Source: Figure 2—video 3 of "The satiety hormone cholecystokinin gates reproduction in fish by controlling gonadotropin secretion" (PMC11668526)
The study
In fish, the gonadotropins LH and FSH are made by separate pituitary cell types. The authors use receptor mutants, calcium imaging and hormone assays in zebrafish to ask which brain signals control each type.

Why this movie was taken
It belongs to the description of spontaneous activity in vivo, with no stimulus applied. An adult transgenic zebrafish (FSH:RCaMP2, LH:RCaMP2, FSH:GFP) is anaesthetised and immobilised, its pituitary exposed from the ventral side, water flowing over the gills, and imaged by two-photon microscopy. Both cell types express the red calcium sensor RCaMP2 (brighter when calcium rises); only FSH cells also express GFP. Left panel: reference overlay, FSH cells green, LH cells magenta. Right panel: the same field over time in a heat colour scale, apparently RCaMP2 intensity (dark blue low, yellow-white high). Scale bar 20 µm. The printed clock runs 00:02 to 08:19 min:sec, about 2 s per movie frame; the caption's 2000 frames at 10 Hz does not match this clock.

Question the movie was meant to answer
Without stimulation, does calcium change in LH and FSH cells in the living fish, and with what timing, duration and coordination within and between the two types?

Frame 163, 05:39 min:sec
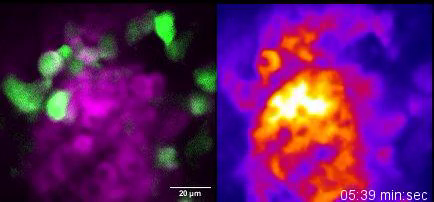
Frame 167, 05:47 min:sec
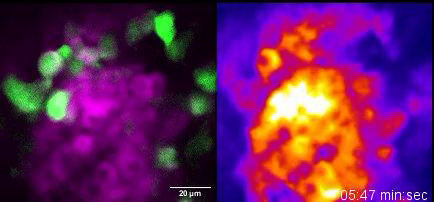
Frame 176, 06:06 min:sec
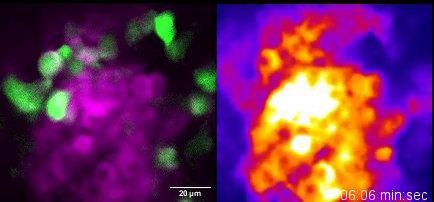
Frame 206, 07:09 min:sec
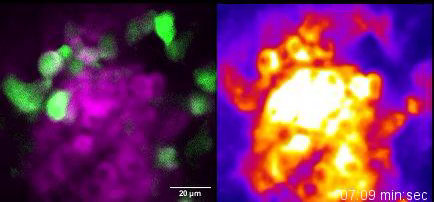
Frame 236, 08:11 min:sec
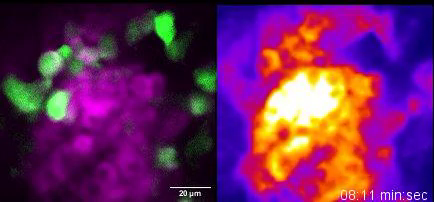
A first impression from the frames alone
First LH cells to load are the first to clear, while their direct neighbours are still filling. Seen: LH cells at the far end lead the surge by two to four seconds. A ring-shaped cell there saturates around its dark nucleus, then fades by about 06:39-06:54, while an adjacent cell reaches its brightest at 06:39-07:09. Peaks therefore differ far more than onsets. Inference: the shared process may be a fast trigger such as depolarisation or a peptide pulse, while each cell's stores, channels and pumps set its own calcium course. Strong equalisation of calcium itself through gap junctions would not predict such unlike neighbours.

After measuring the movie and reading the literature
Hormone cells start together but peak apart
In one calcium surge in one live zebrafish, 12 measured LH-cell regions began to rise within 12 seconds of each other but peaked up to 94 seconds apart, and the ones that started first were not reliably the ones that recovered first.

The decisive tests, repeated surges in the same cells, voltage recording and coupling block, cannot be run on these files. The one test that could be run on the title, whether onset order predicts clearing order, came out against it.

LH cells in this anaesthetised fish rise together once, after more than five quiet minutes. I turned the heat colours back into intensity, registered the frames and measured 12 regions, counting the ring-shaped cell once. All 12 start within 12 s. Their peaks spread over 94 s, or 48 s among little-clipped regions if one very late region is left out. Eight regions are at most 10% clipped and show the same ranges. Background subtraction keeps the order, and lateral motion is about a pixel.

The ring peaks at 378 s and falls to 80% at 408 s. Two neighbours 13-17 µm away peak at 399 and 408 s and fall to 80% at 441 and 466 s. So the ring fades while they are at or near their peak, but they were already 90% full by 383 s. A region falls to 80% before a neighbour within 20 µm peaks in 5 of 20 pairs, and before that neighbour is 90% full in only 2, both involving the same late region.

Earlier starters clear earlier in 39 of 59 pairs, and onset against clearing gives rho 0.41 (p 0.18). Two unclipped regions break the rule outright: one early starter clears late, one late starter clears early. Steepness of rise goes with early clearing in the eight little-clipped regions (rho 0.95) and in tiles (0.78), but not in all 12 (0.36). That was found after looking.

The two ex vivo GnRH movies disagree: peaks spread much more than onsets in one, while the other shows nearly one time course shifted in time. No second spontaneous LH surge is available.

What is seen is a common start with unequal courses, in one event. The cause is untested. A shared trigger followed by local calcium handling is likeliest; uneven peptide delivery remains open. The contrast does not argue against electrical coupling, only against strong mixing of calcium itself.

The paper calls the event synchronised, yet its Fig 2C traces and supplementary heatmap of LH cells already show early and late peaks. Varied gonadotroph responses to one GnRH dose are well known in mammals. What remains new is the map of positions in a live fish, which is modest.

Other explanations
1) Uneven peptide or blood-borne stimulus in dose and duration: about 23%. For: timing is patchy and regional; in fig3-video1 timing is carried by a spreading front. Against: onset poorly predicts clearing (rho 0.41, p 0.18). Not separable from the main reading here.
2) Clipping and out-of-plane light as the whole cause: about 8%. For: brightest cells up to 70% clipped over the event and 100% at peak; a dark channel also rises 52 to 109. Clipping shortens apparent rise and delays apparent decay. Against: same onset and peak ranges in 8 little-clipped regions; order survives background subtraction.
3) Focus drift or swelling: about 4%. For: small shifts at the surge. Against: opposite trends in the same frames, motion about 1 px. Axial shift not measurable.
4) Indicator buffering or expression: contributor. For: brightest regions stay bright longest. Against: half-rise and peak against baseline brightness rho only 0.27-0.31.

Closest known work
Nearest: the source paper PMC11668526 (opened) plots unequal LH traces from this recording; left over is only their position, the neighbour comparison and the failed order rule. PMC3786263 (opened): individual mammalian gonadotrophs respond differently to the same GnRH dose and repeat their own latency and pattern; same kind of variety, but evoked, in culture or slice. PMC4815020 (opened): zebrafish and tilapia LH networks; tilapia LH release needs gap junctions, dye labels at most four cells; no calcium time courses. PMC7842944 (opened): calcium passes between touching medaka LH cells in 71% of uncaging trials; culture. PMC13124488 (search result only): first-responder beta-cells.

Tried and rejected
'First to load, first to clear': not supported (39 of 59 pairs; rho 0.41, p 0.18). Ring clears before its neighbours peak: not met at the 80% level for the whole ring (408 s against 399 and 408 s). Automatic regions: only 8 unclipped in the main movie, half-rise to decay rho 0.32, p 0.53 (n=6); 3 of 8 cleared before their nearest neighbour peaked. Half-rise to d80 is 0.60 (p 0.04) in 12 regions and 0.62 in tiles, but a shared delay or slow rise gives the same sign. Earlier counts treated three spots in the ring as separate; corrected in a check. Wholly display or motion artefact: judged unlikely, axial motion not excluded. Literature searches found no fish LH study of this order; cited medaka calcium imaging was not reached.

